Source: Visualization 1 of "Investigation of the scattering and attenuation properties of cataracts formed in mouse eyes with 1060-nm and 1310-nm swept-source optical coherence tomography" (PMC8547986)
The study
The authors use optical coherence tomography (OCT) to image living mouse eyes. Ketamine/xylazine anaesthesia, which can cause acute reversible lens opacities, serves as the cataract model. Strain is not stated.

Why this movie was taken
To follow one eye by three measures in the same face-on view; the related figure uses 1310-nm data. Left, lens AIP: mean backscattered signal in a 350-µm-deep slab of anterior lens within the pupil (grey, 0-40 dB; brighter is more scattering). Middle, lens attenuation: how fast signal decays with depth there (blue to yellow, 0-5 mm⁻¹; set to zero where signal is too weak to fit). Right, retina SNR: signal returning from retinal depth (grey, 20-30 dB); it is a map of light passing through the front of the eye, not a picture of a retinal area, and eyelashes can also shade it. The dashed outline is not explained. Volumes were taken about every 2 min; the printed clock runs 12 to 28 min (the related figure says 14 to 30 min after injection). No scale bar.

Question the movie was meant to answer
How do lens scattering, lens attenuation and the retinal signal each behave over time, and where, and are they related?

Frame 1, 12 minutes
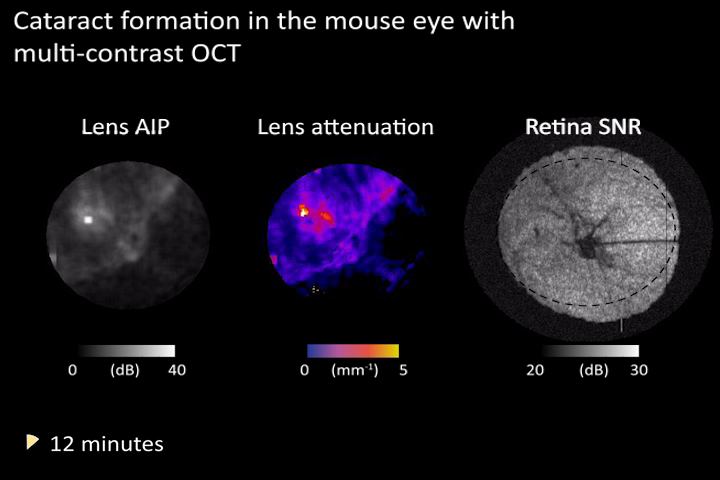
The mouse lens stays clear because its elongated fibre cells, packed with crystallin proteins and meeting end to end at sutures, keep refractive index nearly uniform over distances comparable to the wavelength. It has no blood supply, so the aqueous humour nourishes it and helps set its water and ion balance. Under ketamine/xylazine that balance can fail reversibly. In other work the likely causes include tear evaporation when blinking stops, which concentrates the aqueous and draws water from the anterior lens, and alpha-2-agonist hyperglycaemia; this movie cannot separate them. It asks whether anterior scattering, signal decay with depth and light reaching the retina change together.

At 12 minutes the lens is still mostly transparent. Most of the anterior slab scatters weakly, with faint hazy patches and a band where attenuation is modestly raised; the most intense point is probably a specular reflection, so the extreme attenuation there is doubtful. Zero attenuation toward one side marks signal too weak to fit, consistent with clear lens but not a measurement of it. Retinal signal is strong across most of the pupil. Its dark, branching central shadow may be light lost at the lens sutures, and the straight streak perhaps an eyelash. Without an earlier volume, I cannot say whether the haze is new.

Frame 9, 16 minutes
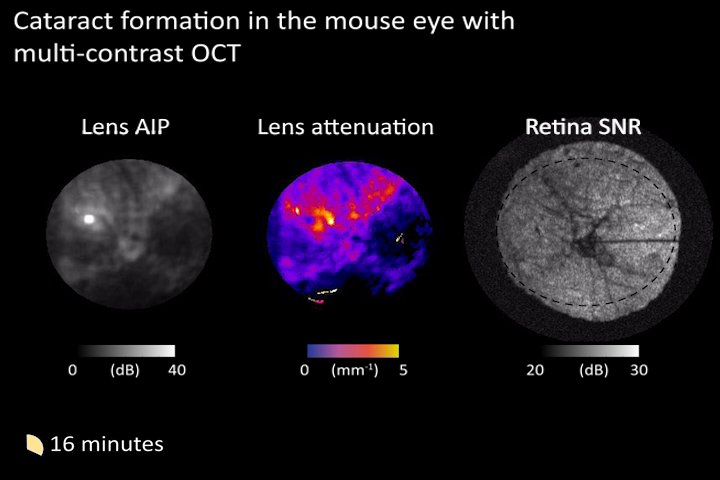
The anterior lens is losing transparency unevenly, fastest in one sector. Over four minutes, attenuation rises step by step near the first raised patch and spreads into a band across that half of the pupil, while the opposite side stays low or unfittable. Mean backscatter rises about 2 dB. Some formerly unfittable tissue now yields values, so it too scatters slightly more. The attenuation peak beside the specular reflection grows at 14 minutes and then shrinks although the reflection persists, so that value may be unreliable.

The retinal signal dims by about 0.5 dB and branching shadows around the centre darken. When the eye shifts slightly, lens pattern and retinal shadows move oppositely in the horizontal, which suggests that the retinal map is a left-right mirror image of the lens maps. Read that way, the darkest branches follow the faint V of haze near the centre, as expected if sutures or adjoining fibre bundles divert light. The strongest attenuation patch still lacks an equally distinct shadow, so deeper lens may contribute.

Such speed probably reflects water shifts that make refractive index uneven between or within fibres, rather than slow protein damage; swelling and dehydration remain indistinguishable here.

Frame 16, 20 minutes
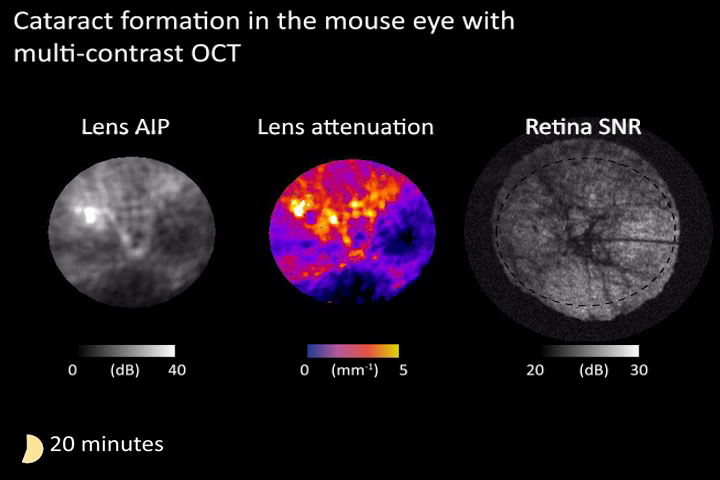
Opacity is spreading beyond its first sector and taking on the architecture of the lens fibres. By 18 minutes both measures have climbed steeply, backscatter by about 3.5 dB on average, and both rise again by 20, when the raised areas link along the V already faint in backscatter at the start and a second band strengthens across the pupil. The V may include arms of the anterior suture, where misaligned or unevenly hydrated fibre tips would scatter strongly. The clearest sectors stay low, but most of their unfittable tissue now gives values, so they too are beginning to scatter.

Less light now returns from the retina. The eye's larger shift at 18 minutes again moves lens and retinal patterns the same way vertically but oppositely horizontally, so the retinal map is almost certainly mirrored. Read that way, retinal signal falls most where backscatter rises most and least behind the lower clear sector, tying light loss to anterior haze. Fine radial shadows that also cross the clear sectors suggest some loss in deeper lens.

The attenuation peak near the reflection has returned and enlarged, weakening my earlier argument that its shrinkage showed an artefact; local haze may contribute.

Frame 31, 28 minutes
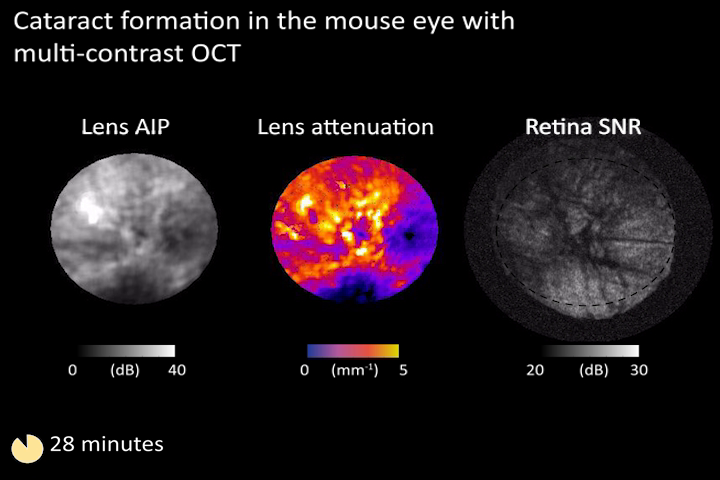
The cataract is maturing from patterned bands into broader haze, and it is still progressing. Attenuation creeps up until 24 minutes, then climbs faster by 28, filling the tissue between the V and the second band. Fibres between the first scattering bundles have probably also become unevenly hydrated. Backscatter rises by about 5 dB, and the V becomes less distinct in its brightening surroundings. A small low-attenuation island persists near the centre, ringed by the strongest values; if this is the suture junction, the flanking fibre ends scatter more than the junction itself.

Allowing for the mirrored retinal map, retinal signal falls most behind the cloudy half and the wedge between the V arms, and least behind the lower clear sector. A bright clump survives exactly behind the island, whose retinal signal hardly changes, while its flanks darken. Anterior fibres therefore shape much of the light loss. The other clear sector also dims somewhat despite low attenuation, so deeper lens, cornea or weaker focusing could contribute.

In this eye, then, scattering and attenuation rise broadly together while retinal signal declines, with substantial spatial agreement. No clearing appears, so reversibility remains untested here.

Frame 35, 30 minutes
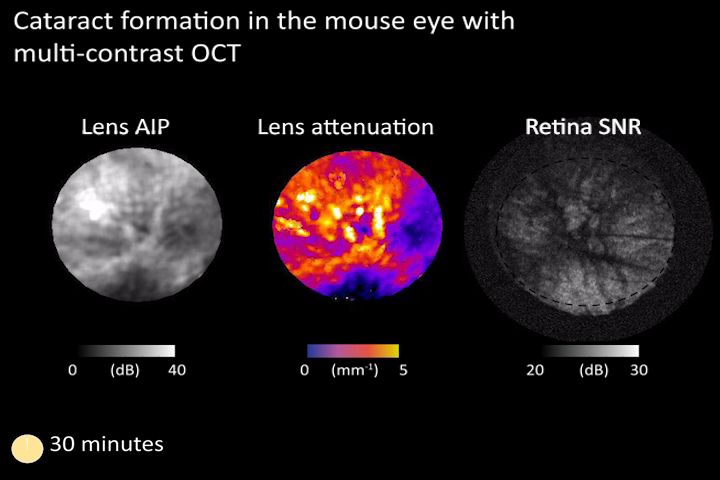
The cataract keeps its established layout over these two minutes, and its two scattering measures part company: mean attenuation barely changes while backscatter brightens by about 2 dB almost everywhere. Because the clearest sectors brighten as much as the cloudy half, a change in alignment or focus as the eye shifts may contribute, although diffuse extra scattering through the whole slab would look similar. Near the centre, the strongest attenuation gathers into short, elongated patches flanking the low island, and backscatter again picks out the V, so the fibre pattern persists within the haze. Probably neighbouring fibre bundles still differ in hydration, keeping refractive index uneven.

Retinal signal becomes patchier, with little overall change. With the retinal map mirrored, the bright central clump lies on the low-attenuation island and dark gaps lie on its strongly attenuating flanks, while light also persists behind the clear sectors. Local anterior attenuation therefore predicts much of the pattern, though the noise floor hides further loss. A plateau cannot be claimed from one interval, and no clear recovery is visible by 30 minutes.

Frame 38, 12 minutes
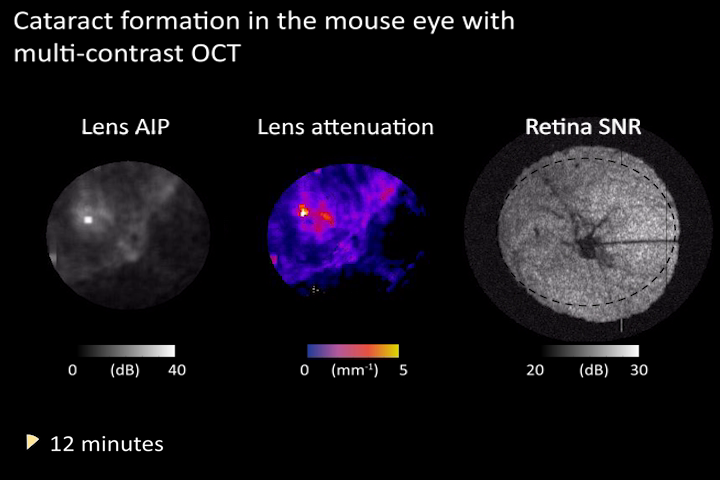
The cataract has not cleared: the recording has restarted at its 12-minute volume, so the apparent recovery is no test of reversibility. Placing start beside end shows instead that the opacity grew on a pattern already there. At 12 minutes the anterior lens carries a faint version of the later V, including the small low-scatter island near the centre. The sectors too clear to fit at the start remain the least attenuating at 30 minutes.

Probably the fibre bundles beside the sutures were already slightly uneven in hydration, or naturally less ordered, and water shifts amplified that difference before involving the tissue between. Over 18 minutes mean backscatter rises about 15 dB and attenuation about 1.6 mm⁻¹, while displayed retinal signal falls about 2 dB, an underestimate because much of it approaches the noise floor. The central retinal shadow, once mirrored onto the lens, lies beside the island at the tip of the V. It is already dark when anterior haze there is faint, which favours an added contribution from deeper lens.

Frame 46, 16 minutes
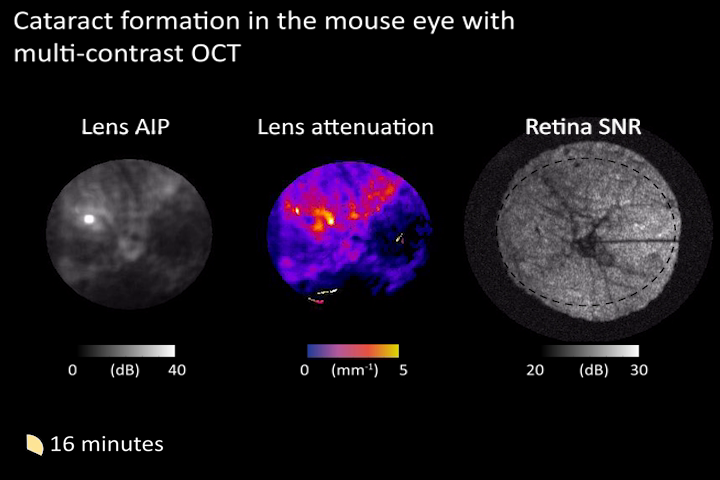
This is the same 12-to-16-minute interval replayed, so it is not a second measurement, but it clarifies the order. Early opacification is not one synchronous event. Between 12 and 14 minutes backscatter rises more, by about 1.4 dB, as retinal shadows darken; between 14 and 16 attenuation rises more, between the reflection and the centre and along the opposite arm of the later V. Anterior fibres are therefore already changing when the shadows deepen, so the shadows need not begin in deeper lens.

With the retinal map mirrored, the early losses are greater behind the two V arms than behind the low island, which keeps its signal. Fibre tips or bundles beside the suture probably scatter first, even before decay with depth changes much. Where scattering sits within the slab cannot be read from two averaged maps, and two-minute sampling makes the order tentative.

The attenuation peak beside the reflection grows at 14 minutes before shrinking; such fluctuation makes the fit doubtful there.

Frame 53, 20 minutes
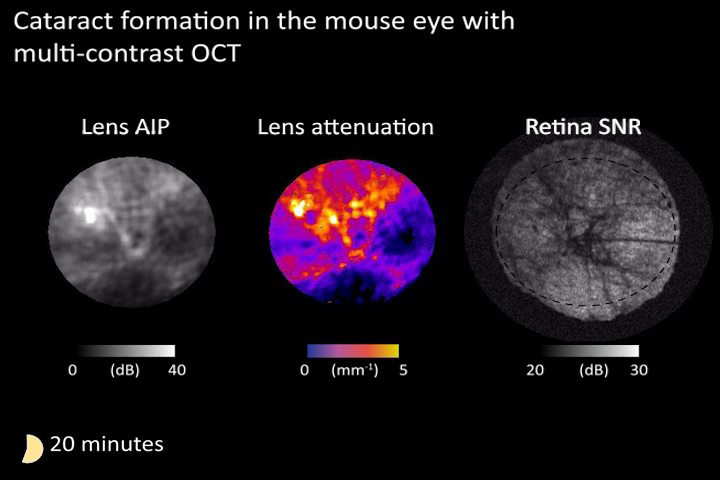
In this replay of 16 to 20 minutes, the opacity grows by separate foci enlarging and merging, not as one front crossing the lens. Attenuation has already intensified in the mid-peripheral patches by 18 minutes, when isolated spots also strengthen near the tip of the V. By 20 minutes these link along its arms and partly ring the low central island. The second band likewise grows from a faint patch visible at 16. Probably the least orderly fibre bundles or fibre tips cross a scattering threshold first as hydration shifts across the whole anterior lens; a solute or water front entering from one edge would fit less well.

Backscatter broadens around the reflection beside the renewed attenuation peak, so local haze may lie there too. Retinal signal falls as fine radial shadows multiply. Allowing for its mirrored display, it falls least behind the low island and lower clear sector and most across the wedge and V arms. Absolute brightness alone misleads, because one side was brighter from the start; the losses link transmission to anterior fibre architecture.

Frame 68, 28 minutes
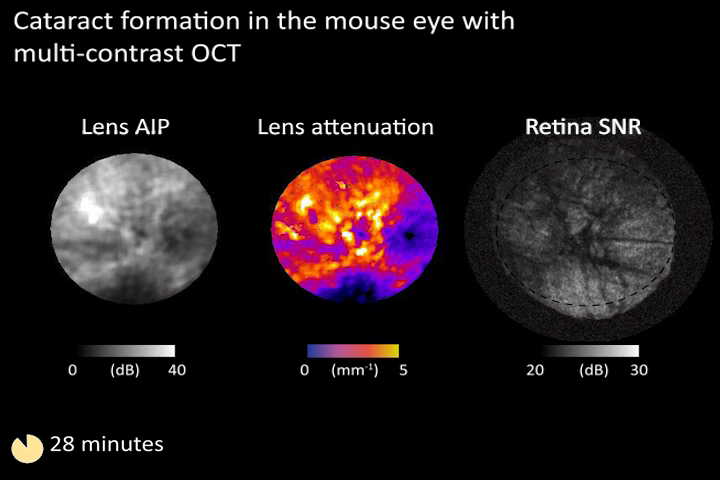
The replayed interval shows that the lens loses transmission steadily while its anterior fibres opacify unevenly. Retinal signal dims at every volume from 20 minutes. Attenuation rises modestly by 26 minutes, mainly around the low central island, whose ring closes on the side toward the clear sector, while backscatter brightens by more than 4 dB. The largest, broadest attenuation step follows between 26 and 28, when mean backscatter gains little more.

The anterior slab matters for this loss: assuming simple exponential decay, each extra 1 mm⁻¹ across 350 µm would cost roughly 3 dB on the round trip. Corneal drying, defocus or deeper scattering could add to it.

The main radial retinal shadows keep their pattern as everything dims, and in the mirrored reading many lie on the strongest attenuation foci. That is consistent with fibre architecture setting the pattern while worsening hydration sets its strength. The two clearest sectors narrow as neighbouring haze encroaches, yet remain least attenuating.

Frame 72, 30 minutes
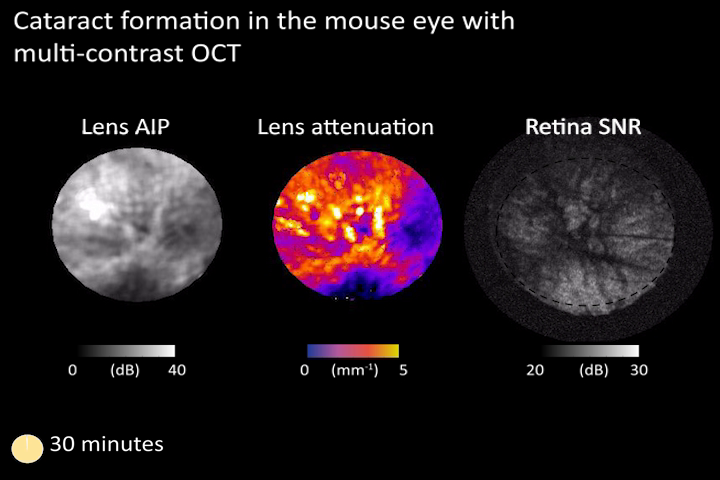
The cataract keeps its fibre-linked layout in this replay of the final two minutes. The island, its flanks, the clear sectors and the pupil edge shift one way across the lens maps; the retinal shadows share the vertical part of that shift but move the opposite way horizontally. A mirrored retinal map explains this most simply: the eye or head moved slightly, carrying all the structures together.

After allowing for that movement, mean attenuation is level while backscatter rises about 2 dB throughout, clear sectors included. Fibres may be scattering more, but a changed beam angle or focus could produce such a uniform rise. The patches beside the island look narrower and more intense, while part of the attenuating arm above them weakens; fibre bundles there may still be exchanging water. The last unfittable point inside one clear sector now gives a low value, hinting that even this tissue scatters slightly more.

Retinal signal stays low and patchy. Its straight streak shifts vertically with the other shadows, so it could lie within the lens, although an eyelash would also shift if the head moved.

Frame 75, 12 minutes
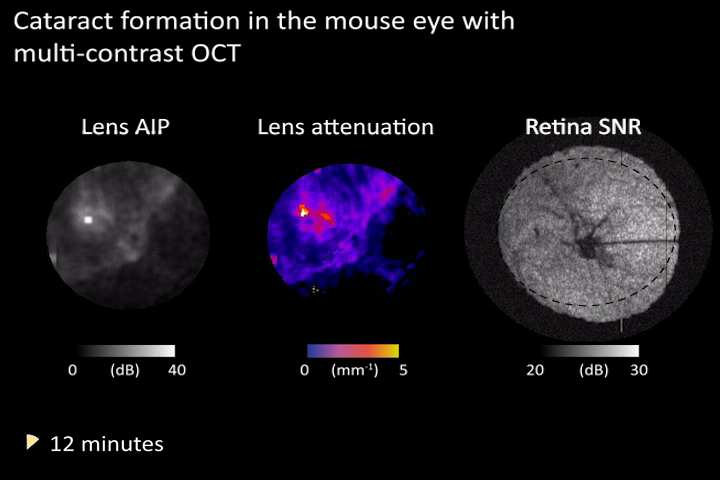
The lens has not recovered: the recording has restarted at 12 minutes for a second time, so this adds no new time point and still no test of reversibility.

Setting the end against the start helps weigh the light loss. With the retinal map mirrored onto the lens, attenuation in the most strongly attenuating quarter rises by about 2.3 mm⁻¹, which on my earlier simple estimate would remove about 7 dB. Retinal signal there falls by only about 2.5 dB as displayed, but by about 7 dB once the background noise is subtracted. In the least attenuating quarter, a rise of about 0.9 mm⁻¹ predicts a little under 3 dB and nearly 4 dB is lost. The anterior slab could therefore account for most of the lost light, although both estimates are rough and light scattered forward at small angles may still reach the retina. The excess over the clearest tissue leaves room for a modest loss elsewhere, in deeper lens, cornea or focusing.

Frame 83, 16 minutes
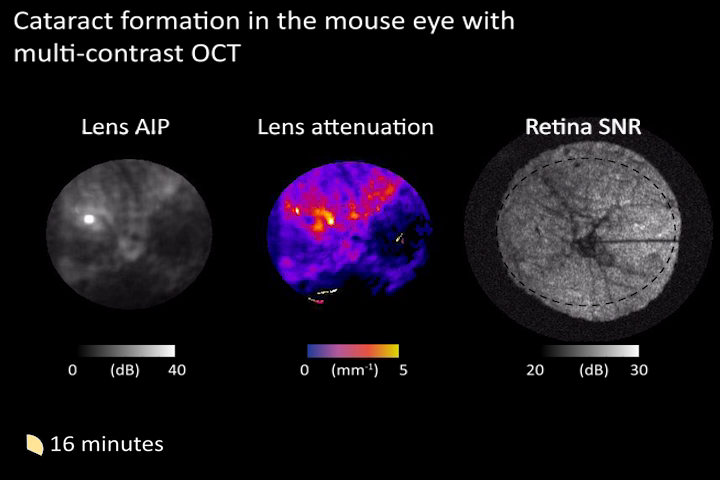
This third pass over the same 12 to 16 minutes adds no independent measurement, but it shows how finely the anterior lens divides as it clouds. Narrow, roughly radial strips near the pupil margin stay low in both backscatter and attenuation while the tissue beside them opacifies. Overlying shade alone should dim backscatter more than the rate of decay, so these are probably fibre bundles that keep a more uniform refractive index than their neighbours. A whole-lens hydration change may therefore be expressed bundle by bundle.

The few extreme attenuation values that appear by 16 minutes inside the clear sector and at the opposite margin have no matching rise in backscatter. They are probably poor fits to weak signal rather than new cataract foci, so only the low values bordering the unfittable tissue support my earlier claim that it had begun to scatter.

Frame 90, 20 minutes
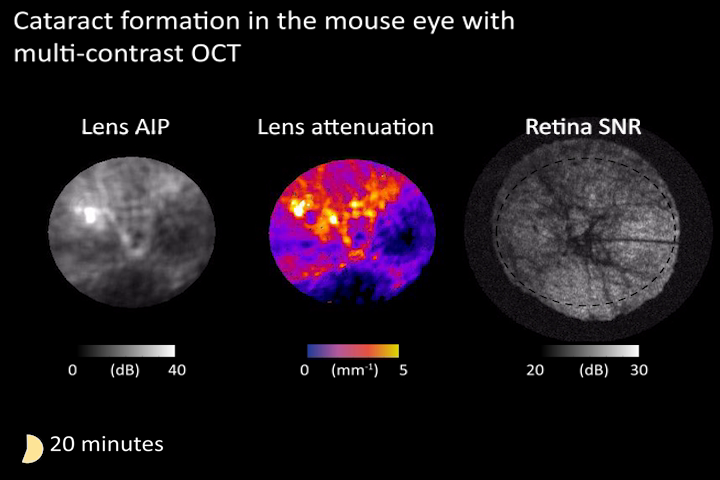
The anterior lens enters its fastest clouding here, although this third pass over 16 to 20 minutes adds no new measurement. From 16 to 18 minutes decay with depth steepens and mean backscatter rises by about 3.5 dB, more than doubling; from 18 to 20 both rise again by less, as the V sharpens. The two measures therefore climb together, and nothing here separates a near-surface step from a deeper one. Backscatter rises two to four times more in decibels over the cloudy half and the wedge than over the clear sectors, so better beam alignment alone would not explain it, and retinal signal falls at the same time. Fibre hydration is probably becoming uneven through much of the slab at once.

The specular reflection lies beside a small low-attenuation spot; the attenuation peak lies further out, toward the pupil margin, where backscatter brightens by 20 minutes. This makes a local haze focus plausible, though glare could still distort the fit. The extreme values inside the clear sector vanish as surrounding signal strengthens, supporting their rejection as poor fits.

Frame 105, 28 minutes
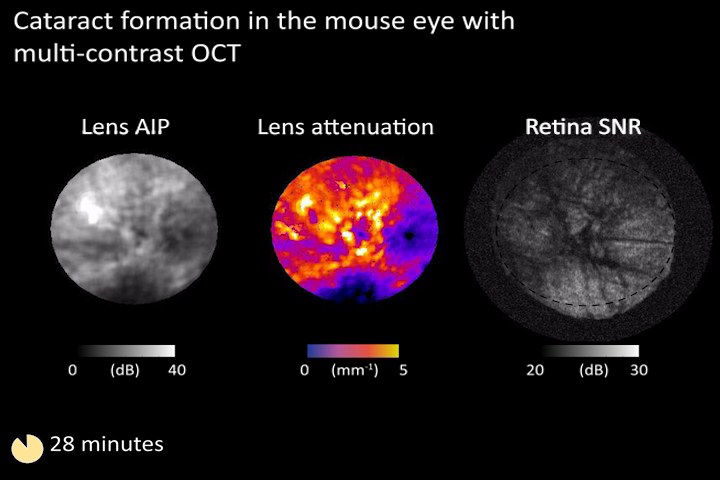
Late opacification is not in lockstep, although this third pass over 20 to 28 minutes adds no independent data. Backscatter in the cloudy half has mostly brightened by 26 minutes, whereas attenuation takes its largest step between 26 and 28. Fibres throughout the slab may brighten together before decay with depth steepens, but alignment could also shift backscatter. The earlier joint rise and this later offset mean that the two measures are related without one always leading the other.

By 28 minutes the wedge between the V and the second band has filled, except for a thin strip still low in both measures, probably a bundle that keeps its index more uniform. The brief extreme values in the lower clear sector at 26 minutes vanish and are likely bad fits.

In the mirrored reading, retinal signal behind the wedge between the V arms and along its margin sinks close to the surrounding background, so light loss there may be underestimated.

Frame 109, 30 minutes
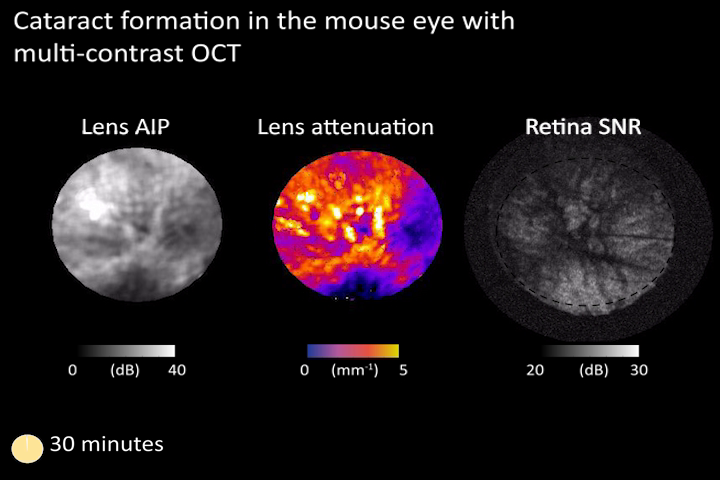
Attenuation has levelled without clearing while its strongest part concentrates along fibre landmarks; this third pass over 28 to 30 minutes adds no new measurement. On the clear-sector side of the central island, separate attenuation foci join into a narrow bar lying along the V arm that sharpens in backscatter. Agreement between the two measures makes a structural source, probably a suture arm or its adjoining fibre tips, more likely than fit noise. The focus below the island weakens meanwhile, so the ring is redistributing more than growing, although beam angle could also do this. The accompanying brightening of backscatter by about 2 dB is too uniform to be assigned to these foci.

Not every high value is cataract. Sharp-edged patches near the cloudy-side margin and in the upper pupil lack matching backscatter detail, as do isolated points at the lower edge; these are probably fitting errors.

The bar gains an independent check from the retina: with the mirrored display allowed for, it and the other flank block light while a clump stays bright behind the island between them. Local anterior attenuation thus controls transmission here, and recovery remains untested.

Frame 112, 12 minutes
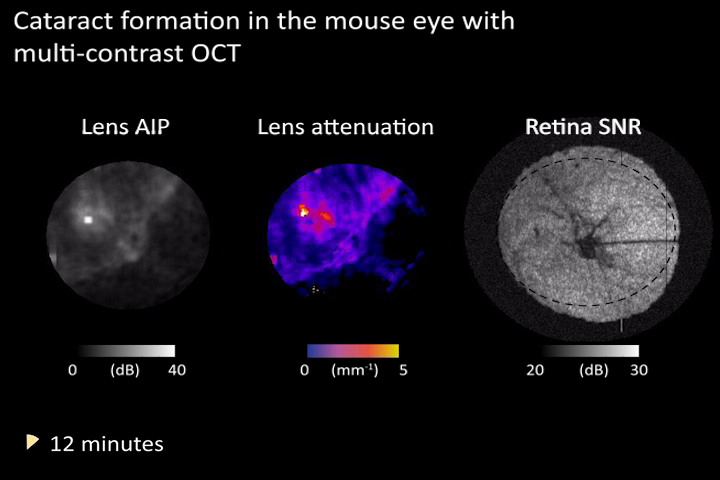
The lens still has not recovered: the recording has restarted at 12 minutes for a third time, so this adds no new measurement.

Comparing the ends refines my claim that the cataract grew on an existing pattern. That holds for the V and the clear sectors, but not for every strong focus. Allowing for the eye's small shift, the intense bar on the clear-sector side of the central island at 30 minutes lies in tissue with low attenuation at 12, although backscatter already faintly traces a V arm there. Fibre architecture probably sets where scattering can develop, while local hydration change decides how strongly it does, so initial attenuation alone is a poor forecast.

Pupil constriction is unlikely to explain the falling retinal signal, because the outlined lens area is, if anything, slightly larger at 30 minutes. With the retinal map mirrored onto the lens, its marginal signal also falls most on the cloudier side and least beside the lower clear sector, which favours optical loss within the eye.

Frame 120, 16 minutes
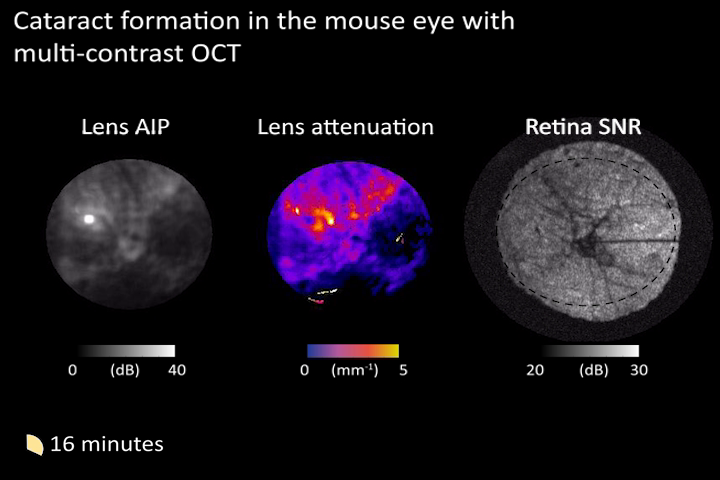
Fibres near the suture appear to be losing transparency in the anterior lens, perhaps with deeper fibres, although this fourth pass over 12 to 16 minutes adds no new measurement. The retinal map moves oppositely to the lens maps in the horizontal and is probably mirrored. Read that way, the shadows that darken by 14 minutes run mainly along the two V arms, where backscatter is also rising, so anterior cortex can cast them. Finer shadows fan into the clear sectors, where anterior attenuation and backscatter both stay low; these could come from posterior suture arms or deep fibres, though this movie cannot fix their depth.

Meanwhile, attenuation climbs along the V arm beside the clear sector without its edge advancing far. A water or solute change spreading freely sideways would blur that boundary; fibre alignment, or differing water balance between fibre groups, probably preserves it. Near the reflection, two foci at 14 minutes join into a hook by 16, so patches merge within the cloudy half while its border with the clear sector holds.

